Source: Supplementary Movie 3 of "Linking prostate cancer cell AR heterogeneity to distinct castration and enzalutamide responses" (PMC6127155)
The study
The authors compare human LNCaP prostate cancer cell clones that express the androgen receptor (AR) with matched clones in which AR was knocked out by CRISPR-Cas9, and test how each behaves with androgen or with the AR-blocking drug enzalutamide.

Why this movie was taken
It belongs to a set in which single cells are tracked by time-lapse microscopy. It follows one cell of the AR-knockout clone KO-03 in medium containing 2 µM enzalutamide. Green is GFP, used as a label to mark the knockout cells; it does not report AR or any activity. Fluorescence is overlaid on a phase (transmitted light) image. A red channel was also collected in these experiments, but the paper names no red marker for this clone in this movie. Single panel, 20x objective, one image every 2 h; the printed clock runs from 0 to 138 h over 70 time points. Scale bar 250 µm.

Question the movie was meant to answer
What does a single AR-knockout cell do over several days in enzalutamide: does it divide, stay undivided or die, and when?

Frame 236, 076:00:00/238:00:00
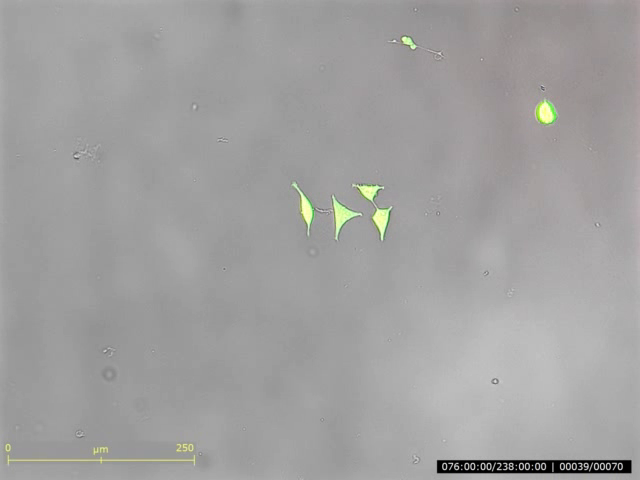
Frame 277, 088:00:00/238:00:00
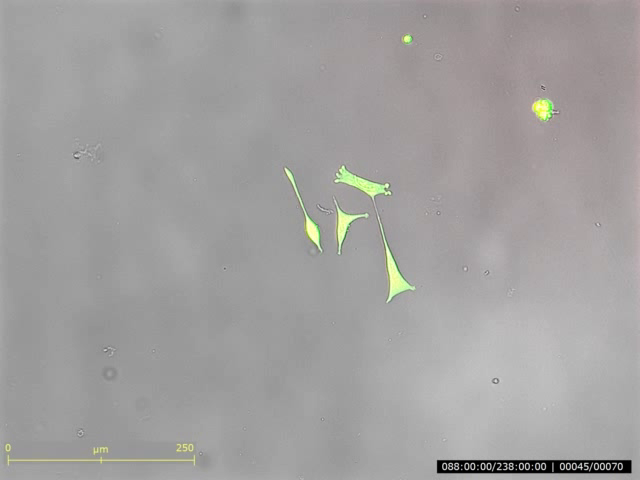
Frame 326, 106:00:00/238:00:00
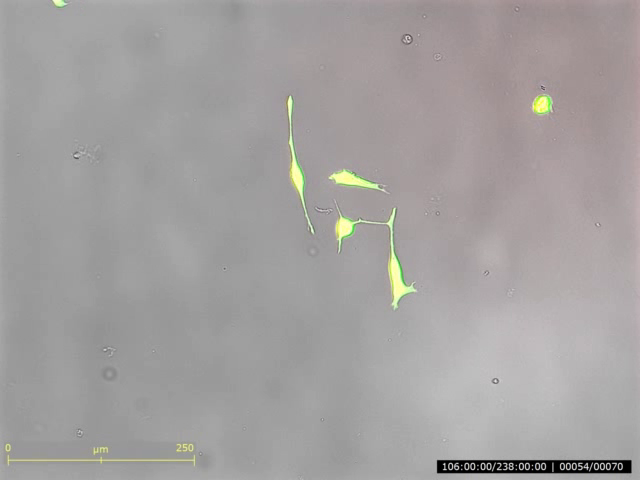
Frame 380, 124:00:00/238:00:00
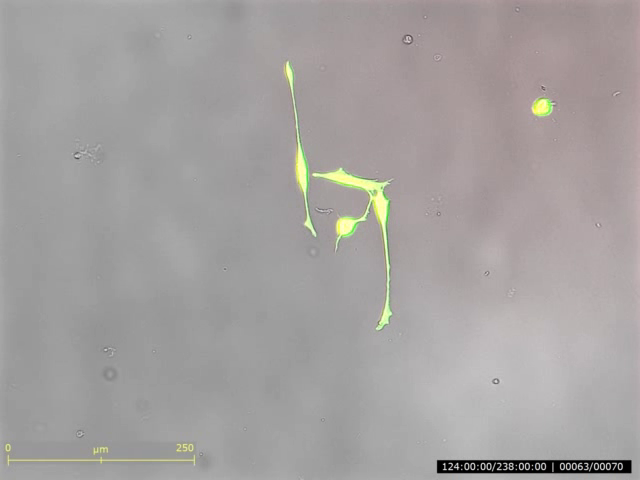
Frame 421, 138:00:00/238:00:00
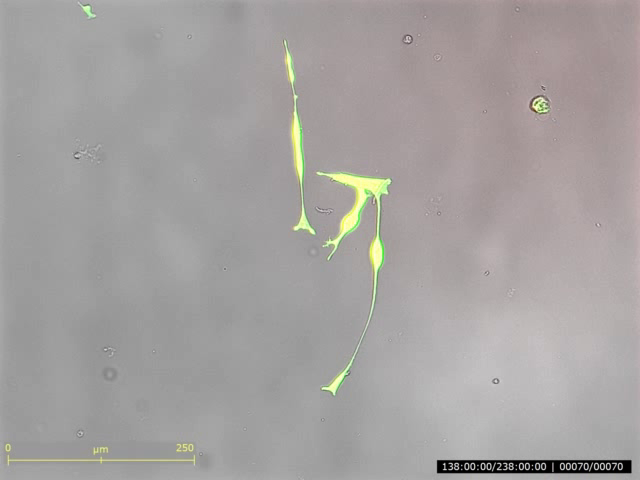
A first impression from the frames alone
One cell shuttles its body repeatedly to and fro along the same track, with more than one full reversal. Seen: its body is far from the group at 88 h, back beside it with a ruffled front at 92 h, away again at 100-106 h, back at the group by 114-124 h, then sliding away again by 128-138 h. Throughout, it keeps a process along roughly the same line and anchors at both ends. The summary mentions only the last back-and-forth. Inference: this resembles a tug-of-war between two adhesive ends, with alternating contraction or motor-driven nuclear movement, perhaps guided by a matrix or membrane trail the cell laid down. The swings look roughly 20 h apart, but too few are seen to call it an oscillator.

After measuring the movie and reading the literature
A cancer cell shuttles along one track
Over about two days one prostate cancer cell moved its body out, back, out, back and part-way out again along one line roughly 110 µm long, as elongated cells with two sticky ends are known to do, and a cell that still has the androgen receptor did much the same.

The lower-right granddaughter of the tracked AR-knockout cell really does shuttle. It sat beside its relatives until about 80 h, then stretched downwards while a thin thread still joined it to its sister. Its body reached the far end at 88 h, was back by 92 h, out again by 102-106 h, back by 114-124 h, and then went about half-way out a third time. The body swung over about 110 µm, with four reversals above 50 µm and 97% of the variance on one axis. Background drift was at most a pixel, and the cell could be followed at every time point.

Several measurements cut the first reading down. The process was not held throughout: at 94 h it had shortened. The third outgrowth left the old line. Intervals of 18 h and 32 h give no clock.

The mechanism is untested. Nothing labels nucleus, myosin, microtubules, adhesions or matrix, and no inhibitor or drug-free movie exists here. From shape, the likeliest account is two competing adhesive ends. On 3 of 3 outward trips the far tip led the body. On 0 of 2 returns was a spread front seen before the body moved, so alternating pull is shown only for one direction. Loss of the sister thread between 88 and 90 h may have triggered the first return.

On the second trip the cell gripped two points near those it used on the first, within several pixels. This is one revisit by one cell. The left point was clearly empty at only one time point, the third trip used neither, and a speck lay near the right point before any visit. A self-laid trail is therefore a lead, not a result.

The behaviour does not require AR loss: the one AR-30 cell in Movie 2 ran out and back on one diagonal before settling. One KO-16 cell in Movie 1 moved its body between two ends, while another stayed still. Movie 4 is not testable. Among the four granddaughters here, one shuttled clearly, one weakly and two not evidently. Whether AR loss or enzalutamide alters how often this happens is unknown.

The paper uses these movies for division, clone size and death; Fig. 6 and the passages and supplement parts examined report no migration. To-and-fro motion over cell-laid footprints is published for MDCK and Caco2 cells on printed lines (PMC8257581). What remains new is a modest example in another cell line on an unprinted dish.

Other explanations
1. Self-laid trail (about 15%; compatible with the main explanation). For: one revisit regrips two earlier points, and MDCK and Caco2 do this in print. Against: 1 revisit only, third trip used neither point, left point empty at only one clear time point, no trail visible, tail may have kept an invisible thread. Matrix staining could not be run.
2. Fixed substrate feature (about 25% for the right point). For: speck there beforehand, 6-7 px away. Against: none seen at the left point.
3. Recoil when the sister tether broke (about 20%, first return only). For: thread present at 88 h, gone at 90 h, fast return 88-92 h. Against: losing that tether should favour moving away; the second return has no such break.
4. Attraction to relatives (about 20%, contributing). For: 2 of 2 returns end beside relatives; a process joins it to one from 94 h. Against: the AR-30 cell shuttles with no neighbour seen in the sampled frames.
5. Nucleus-only transport in a fixed process (under 10%). Against: the ends move too. No nuclear label, so untested.
6. Identity swap, drift or splicing (under 3%).
7. Intrinsic 20 h clock (under 5%): intervals 18 h and 32 h, too few cycles to test.

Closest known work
PMC8257581 (passages opened), Cell migration guided by long-lived spatial memory, 2021. Same: isolated epithelial cells, including Caco2 cancer cells, go to and fro over visited ground, amplitudes up to 500 µm, periods up to 20 h, attributed to deposited footprints including fibronectin and laminin; it notes oscillatory migration in various cell types. Differs: printed fibronectin lines and regular sawtooth motion; here an unprinted dish, irregular intervals, and a process spanning the track. Left as new: the cell line and the lack of a printed line, plus one unreplicated two-point re-grip.
PMC9982589 (opening only): tips coupled to the nucleus on 1D fibres. PMC8244869 and PMC6911083 (openings only): LNCaP neurite-like or neuroendocrine shape; no shuttling stated there. Ten searches found no LNCaP body shuttling, but several returned mostly irrelevant hits, so absence is weak evidence.

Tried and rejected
Free wandering: rejected against an isotropic step-matched null only. Stage drift: 0-1 px. Repeated frames: each time point held about 6 frames, counted once. Identity swap: rejected. 20 h oscillator: unequal intervals. Behaviour requiring AR knockout: rejected by 1 AR-30 cell. My own earlier claims withdrawn: re-grip precision of 3 µm (mask tip unreliable), re-grip 8-12 h after shortening for both points (true only of the right one, about 8-10 h), and a spread front preceding the returns (not seen, 0 of 2). Whole-mask centroid understates late excursions, so the thickest point was used; that measure fails for the left granddaughter after 118 h. Green mask misses thin tails at 92-94 h (a check against).

